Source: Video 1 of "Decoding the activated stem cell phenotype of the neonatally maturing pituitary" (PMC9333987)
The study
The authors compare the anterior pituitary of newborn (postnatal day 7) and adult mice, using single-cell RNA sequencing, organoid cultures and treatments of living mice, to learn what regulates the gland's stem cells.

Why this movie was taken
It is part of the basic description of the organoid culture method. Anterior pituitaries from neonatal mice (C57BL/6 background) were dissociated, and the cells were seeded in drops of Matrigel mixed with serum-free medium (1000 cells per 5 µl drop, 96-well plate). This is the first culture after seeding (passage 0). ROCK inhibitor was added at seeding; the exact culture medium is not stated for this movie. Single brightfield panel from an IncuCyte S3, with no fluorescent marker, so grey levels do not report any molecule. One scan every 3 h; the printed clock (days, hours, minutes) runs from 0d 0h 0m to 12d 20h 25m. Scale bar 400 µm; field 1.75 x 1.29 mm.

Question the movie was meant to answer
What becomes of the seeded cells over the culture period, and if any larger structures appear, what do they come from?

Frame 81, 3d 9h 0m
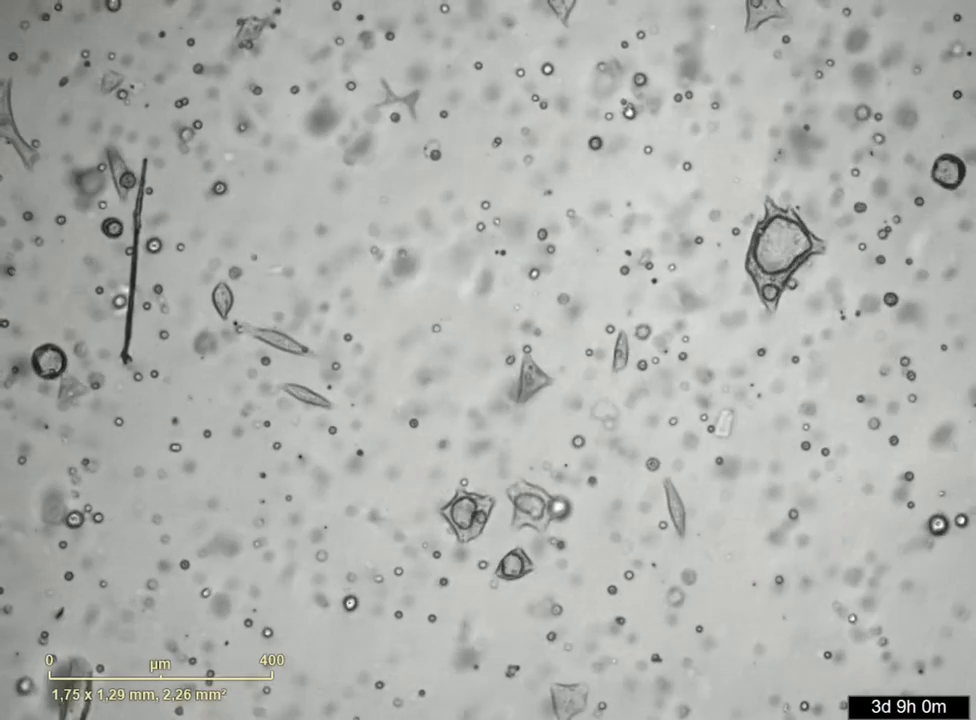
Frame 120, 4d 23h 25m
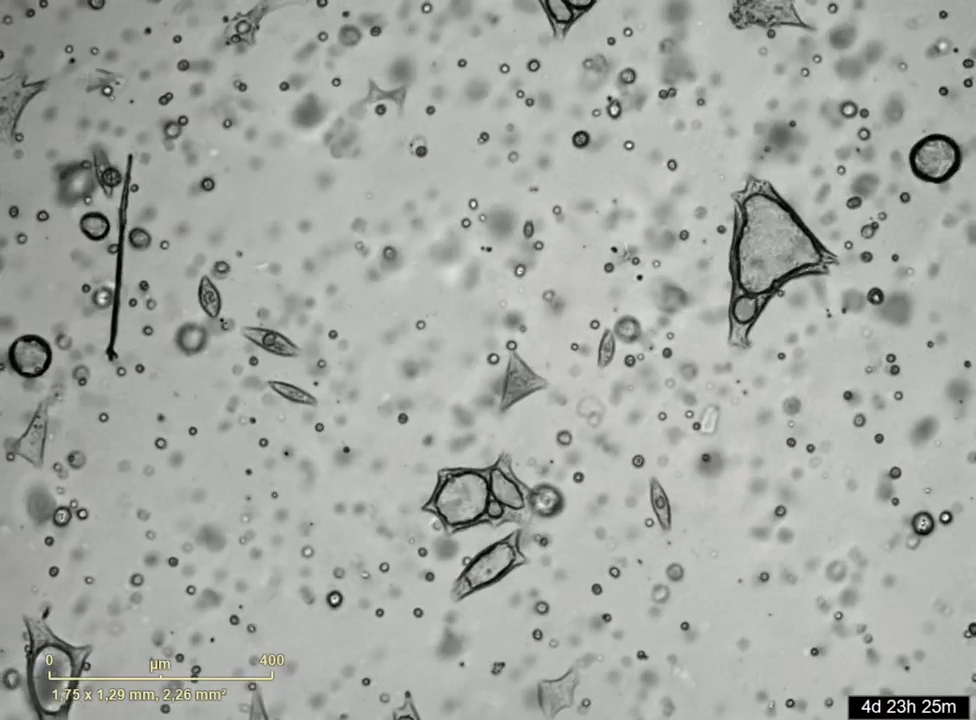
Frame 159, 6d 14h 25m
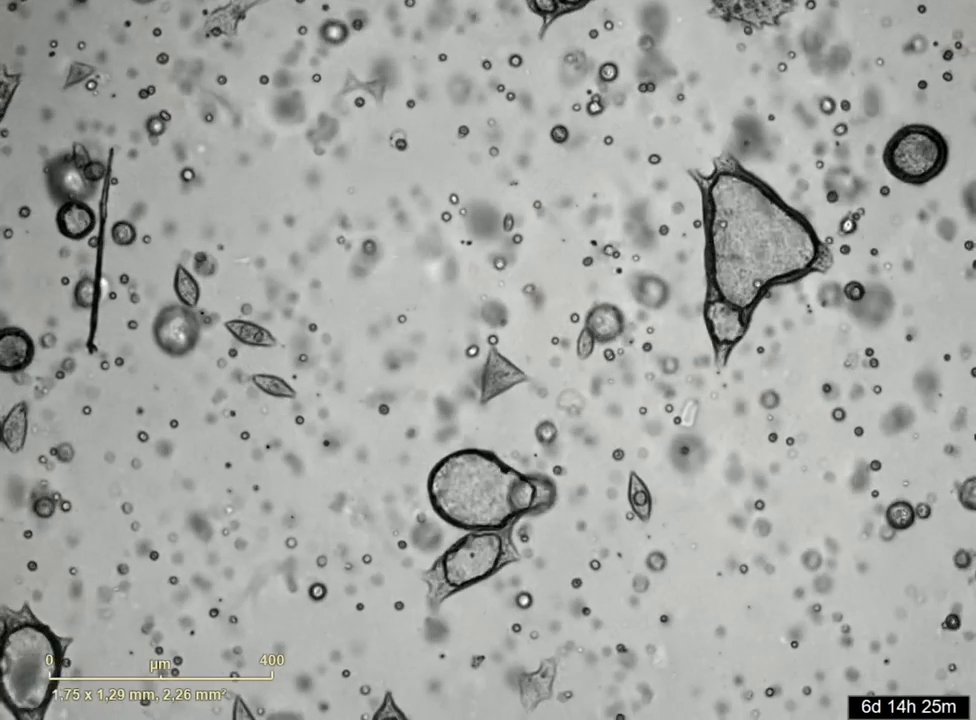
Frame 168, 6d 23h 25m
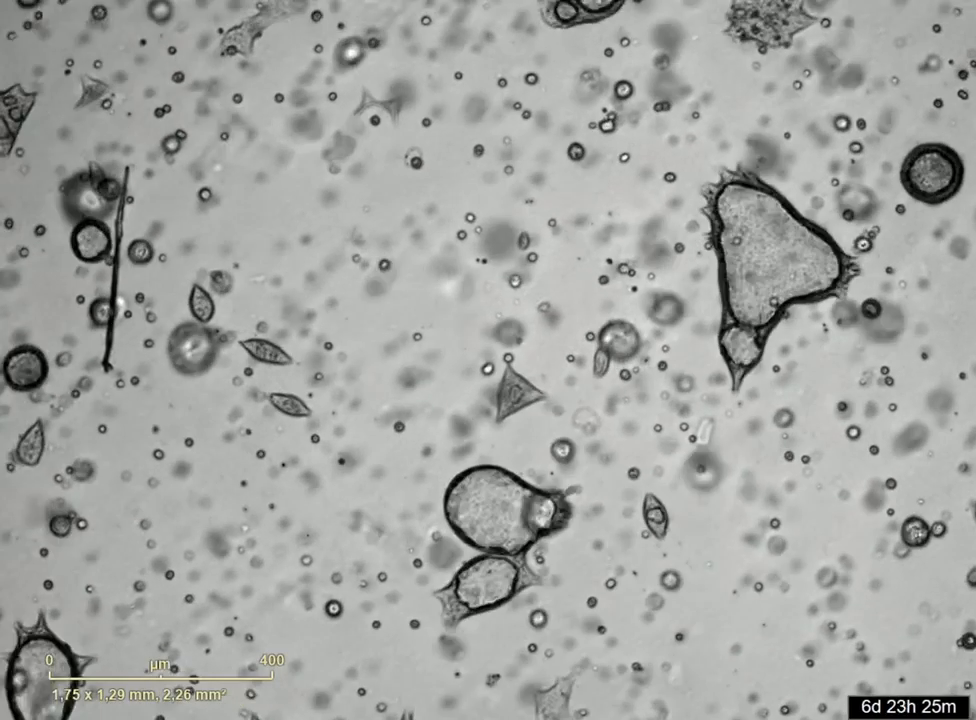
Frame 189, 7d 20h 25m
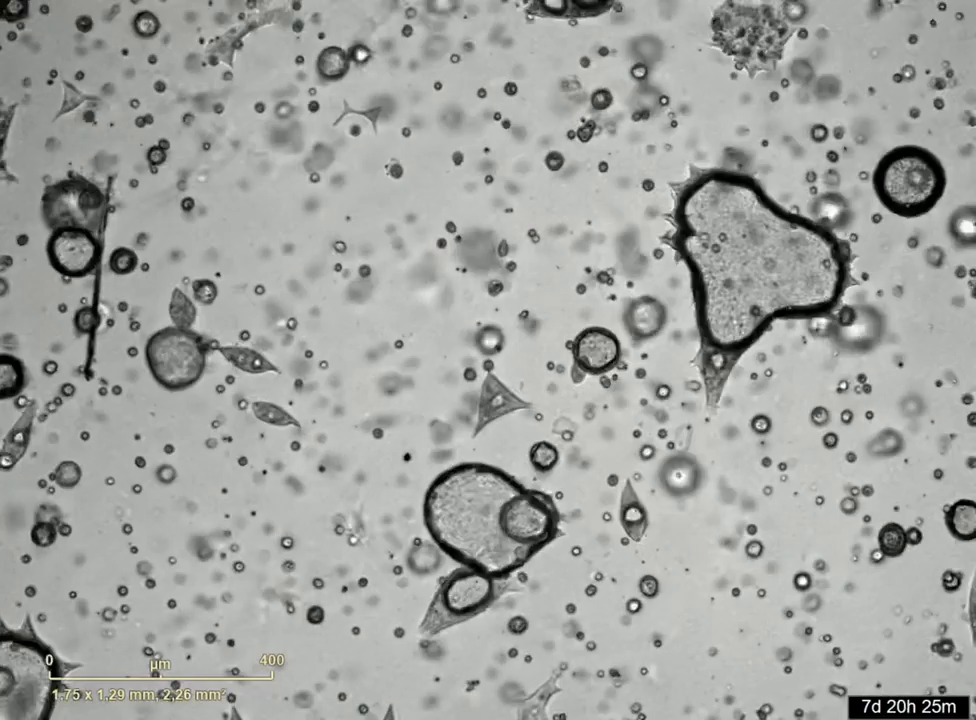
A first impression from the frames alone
Smooth cysts repeatedly arise beside angular or spindle bodies. Frames: a round cyst grows among the left spindles from about 4d 9h, another beside the spindle near the large organoid, and one against a polygon. Later ones appear at the triangular body's apex, next to the far spindle, and at the pair's upper and left sides. Several angular bodies barely grow while the round neighbour fills. Inference: the angular bodies could be a local niche (secreted growth factors, matrix softening) that wakes round cells, or could release cells that form cysts. Some cysts are isolated, so a neighbour is not required. Depth overlap or uneven seeding could produce the pattern.

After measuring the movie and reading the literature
Cysts beside angular bodies: no more than chance
In this one culture, all seven round hollow organoids named as growing beside angular cell bodies were already separate objects in the first day or so, and organoid-forming cells were not measurably closer to angular bodies than the hundreds of seeded cells that did not grow.

The decisive tests, a z-stack, lineage labels, marker staining and repeat wells, cannot be run on this material. What can be tested is where the cysts come from and whether they start unusually close to angular bodies.

The final juxtapositions are real. After removing stage drift, I traced the seven named cysts back. All seven are objects separate from the angular body by about frames 6-30. Three begin as a clear round cell; three are blurs and one is faint, so a single-cell origin is not shown for those four. Three of the seven start 70-100 um from their supposed partner and end near it as structures expand. The bead on the triangle's apex is not the cyst. At frames 186-189 the focus or optics jump and many cysts sharpen together, so some late 'appearances' are a timing artefact.

I compared 22 cyst origins with 620 seeded blobs. The median distance to an angular body was 95 against 113 um (p=0.17); 6 of 22, against 19%, lay within 50 um (p=0.24). The evidence is not all one way. The trend pointed towards proximity at four of four cut-offs, and some variants reached p=0.07-0.09, uncorrected. But adding six smaller growers abolished it (p=0.72), as did removing one uncertain and one contacting origin at 50 um. The test would usually see a threefold effect, not a twofold one. Positions were marked by hand and ignore depth.

Angular bodies are also not a clear non-growing helper class. The polygon pair and the large angular body become the biggest cysts, and spindles and the triangle form cavities. What these cells are is untested.

The paper already uses the left-trio cyst: the arrow in Figure 2-figure supplement 1D follows that site from day 0 to 12 as growth from one cell. Its mixed-label culture favours clonal growth. It reports paracrine stimulation in mixed culture, reduced by the WNT inhibitor DKK1, so signalling between bodies is plausible, but not shown to be local to angular ones. The other two movies are fixed organoids.

My reading, for this field only: independent outgrowths in a dense drop, brought together by projection and growth. A small niche effect remains open; nothing here establishes it.

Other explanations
1) Local niche (secreted factors, matrix softening), about 12%. For: weak trend; bulk paracrine effect in the paper (Fig 2D; Fig 3-supp 2F). Against: no significant enrichment; 6 cyst origins against 127 detected blobs within 50 um. A 1.5-2-fold effect is not excluded (power 20-41%).
2) Angular bodies release the founder cells, about 2%. Against: 7 of 7 are separate by about f6-f30, and the polygon-contact cell and its polygon are apart at f1-f6. Release between 3 h scans from a body out of focus cannot be fully excluded for the 4 blurred or faint origins.
3) Uneven seeding as the main cause, about 8%. Seeded blobs (113-116 um) are already nearer than uniform positions (124 um).
4) Focus jump at f186-189: real, explains some late 'appearance', but not the cysts themselves, which exist earlier as blurs.

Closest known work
Nearest: PMC9333987 (source, opened): displays the same left-trio cyst as clonal and reports paracrine stimulation in mixtures; no spatial analysis. 
PMC7803373 (Russell 2021, opened): SOX2+ pituitary cells send WNT to neighbouring committed progenitors in vivo; local signalling, but genetic evidence and the stem cell is the sender. 
PMC10442803 (review, opened): pituitary organoids grow clonally from SOX2+ cells; adding mesenchyme is a future aim. 
PMC6514079 (opened): chicken gut organoids move, collide and fuse in Matrigel; explains how organoids meet, different tissue. 
PMC10212920, PMC10792855 (seen in search only): stromal support of gut epithelium. 
Left as new: only a null spatial test in one field.

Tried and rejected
Ring fits on small defocused cysts gave false minima and were dropped. Debris sharpness as a focus gauge was contaminated by cysts entering the window; direct frame comparison used. First registration call failed, redone. First blob set included detections on the rod and a large cyst rim; cleaned with the same conclusion. Pair-top origin was misplaced by about 12 px in a check and corrected in a check. No literature on neighbour distance in organoid formation surfaced.

